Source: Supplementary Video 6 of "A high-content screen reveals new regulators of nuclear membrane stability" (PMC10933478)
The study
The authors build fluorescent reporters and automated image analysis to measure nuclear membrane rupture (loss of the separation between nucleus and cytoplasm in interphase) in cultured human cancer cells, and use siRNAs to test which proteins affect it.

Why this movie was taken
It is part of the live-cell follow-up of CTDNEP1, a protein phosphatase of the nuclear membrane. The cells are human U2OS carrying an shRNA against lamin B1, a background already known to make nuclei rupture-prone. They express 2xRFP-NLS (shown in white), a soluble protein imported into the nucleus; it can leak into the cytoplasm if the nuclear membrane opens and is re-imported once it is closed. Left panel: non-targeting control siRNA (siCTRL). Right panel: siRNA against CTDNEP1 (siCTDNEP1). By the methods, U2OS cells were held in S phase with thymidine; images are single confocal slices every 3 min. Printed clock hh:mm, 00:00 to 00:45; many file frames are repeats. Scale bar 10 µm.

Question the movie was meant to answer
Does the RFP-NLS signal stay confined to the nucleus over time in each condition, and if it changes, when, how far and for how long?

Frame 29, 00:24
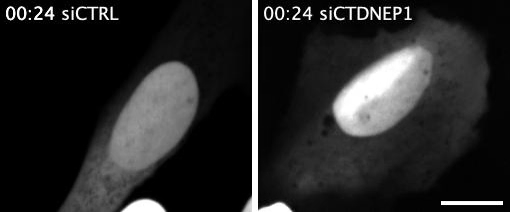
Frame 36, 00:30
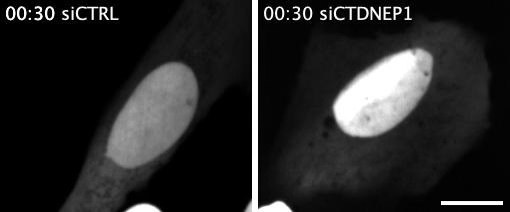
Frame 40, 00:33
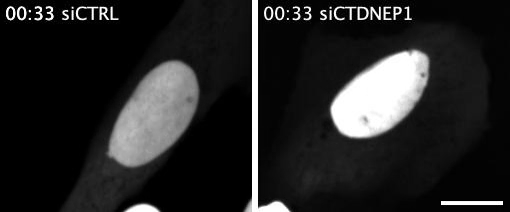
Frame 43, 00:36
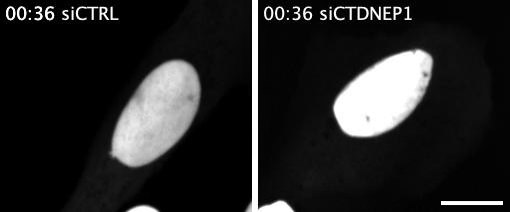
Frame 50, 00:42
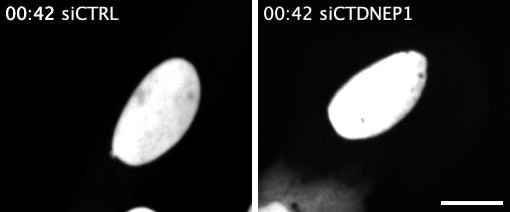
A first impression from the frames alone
Clearance of escaped reporter speeds up with time in both cells, with similar curves about one interval apart. Seen: from its 00:27 peak, the siCTDNEP1 cytoplasm keeps about 3/4 at 00:30, under half at 00:33 and about 1/5 at 00:36. The control keeps over 9/10, about 2/3, about 2/5 and about 1/5 at 00:30, 00:33, 00:36 and 00:39. The fraction removed per 3 min therefore rises. Known: simple first-order import through a sealed envelope would remove a constant fraction, fastest in absolute terms at the start. Inference: there is a lag phase, either a hole narrowing gradually or the RanGTP gradient rebuilding after closure. The similar shapes suggest that CTDNEP1 loss mainly leaves this program intact. The background does not predict sigmoidal recovery.

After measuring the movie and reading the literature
Escaped nuclear protein returns slowly, then faster
After the nucleus broke open, the leaked marker went back slowly at first and then faster in three of the five cells measured; sealing of the hole over several minutes would explain this, but sealing itself was not imaged.

When a nucleus ruptures, a soluble NLS reporter spills into the cytoplasm. Recovery needs two things: the hole must stop leaking and import must pump the protein home. With a sealed envelope and unsaturated import, a constant fraction should leave the cytoplasm per interval.

No closure marker or Ran sensor was imaged and frames are 3 min apart, so the cause of any departure is untested.

What is seen: after reducing the file to 16 time points and subtracting pre-rupture signal, both S6 cells clear slowly at first. The CTDNEP1-depleted cell removed 26, 41, 48, 52 and 47% per interval after 00:27; the control 11, 31, 42, 51 and 59%. Bootstrap ranges for steps one and two separate in 2 of 2 cells. The control nucleus agrees: gain per unit of cytoplasmic supply rose four- to five-fold from 00:27 to 00:36.

What narrows it: in the depleted cell steps two and three overlap, and a constant fraction from 00:30 fits, so closure inside one interval would suffice. The control is slow for two intervals, but its continuing late rise depends on a black level clipped to zero, and its far cytoplasm was still filling at 00:30. The cells are about 1.9 min apart, not a full interval.

In other movies, the long S1 rupture went 3, 2, 11, 15, 19, 31, 28 and 29%, a rise over several frames. The brief ruptures did not: S3 66, 57%; S5 60, 52, 57, 47%. So the slow start appears in 3 of 5 ruptures and is absent in both brief ones. An earlier single-patch reading of S5 hinted at a weak lag; the full mask did not bear it out. Reporter and leak size differ between these cells, so dependence on rupture length is only suggested.

The best account is leak, then seal, then import. It competes with Ran recovery, which predicts the same curves; a smooth ramp in fact fits both S6 cells best. Saturated import alone is less likely, because absolute loss was smaller in the first interval than the second in 2 of 2 cells, although it fits the control about as well as a delayed exponential.

The paper plots no clearance kinetics in what I examined, but reports unchanged rupture duration after CTDNEP1 loss over about 400 events per group, far stronger than two cells. Robijns and colleagues already described recovery as repair plus re-import, slowed by leakage. What remains new is a small measurement of curve shape.

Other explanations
1. RanGTP or import machinery rebuilding after closure: about 12%. For: smooth ramp fits best; no lag in 2 of 2 brief ruptures. Against: no sensor; a narrowing hole predicts the same curves, so there is no discriminating test here.

2. Saturable import as main cause: about 8%. For: it makes fractional clearance rise as cargo falls. Against: absolute loss should be greatest at the peak, but was smaller in the first interval than the second in 2 of 2 cells (3.8 then 9.4; 8.3 then 9.7); AICc 8.7 versus 2.0 for delayed exponential in siCTDNEP1, but about equal in control (16.9 versus 16.1).

3. Display, mixing or sampling as the whole cause: about 15%. For: clipping can account for the control's late rise and mixing delays its far side; in siCTDNEP1, closure inside one 3-min interval is enough. Against: the control's second interval is also slow at plausible offsets; its nucleus shows the lag; S1's rise lasts several frames. A power-law gamma would leave an exponential exponential (reasoning).

4. CTDNEP1 effect on recovery, or its absence: not testable with 1 cell per condition.

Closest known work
Nearest: PMC4962089 (Robijns 2016; passages opened). It synchronises many mCherry-NLS ruptures, measures recovery half-times and initial rates, says half-time combines repair and re-import, and suggests simultaneous leakage slows recovery; CHMP4B knockdown lengthens it in LMNA-knockout HT1080. Same: the leak-plus-import idea. Left as new: per-interval cytoplasmic clearance with a slow start, in 3 of 5 ruptures.

PMC8657813 (BROX; passages opened): mCherry-NLS recovery, time to 90% ratio used as repair time; no lag analysis found in the passages read.

PMC13618999 (review; passages opened): BAF within 15 s, LEMD2 about 100 s, CHMP7 100-300 s, CHMP4B/VPS4 within 2 min; recovery minutes to hours.

PMC11445188, PMC13366362: opened by keyword; no competing kinetic result found.

PMC10933478 (source): no duration difference.

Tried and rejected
- Single exponential from the peak, pre-rupture baseline: poor (rmse 3.1 control, 1.5 siCTDNEP1).
- Pure saturable import: does not explain the small first-interval loss.
- Acceleration to the end: siCTDNEP1 fits a constant fraction from 00:30; control depends on clipped black.
- A full-interval offset between cells: about 1.9 min instead.
- siCTDNEP1 nuclear recovery: saturated.
- Control left-strip ROI: contaminated by the moving nucleus.
- My single-ROI S5 result (45, 61, 54%) suggested a weak lag; the whole-cytoplasm mask (60, 52, 57, 47%) does not support it.
- The siCTDNEP1 mask includes a sliver of panel edge; constant, removed by subtraction; patches without it agree.

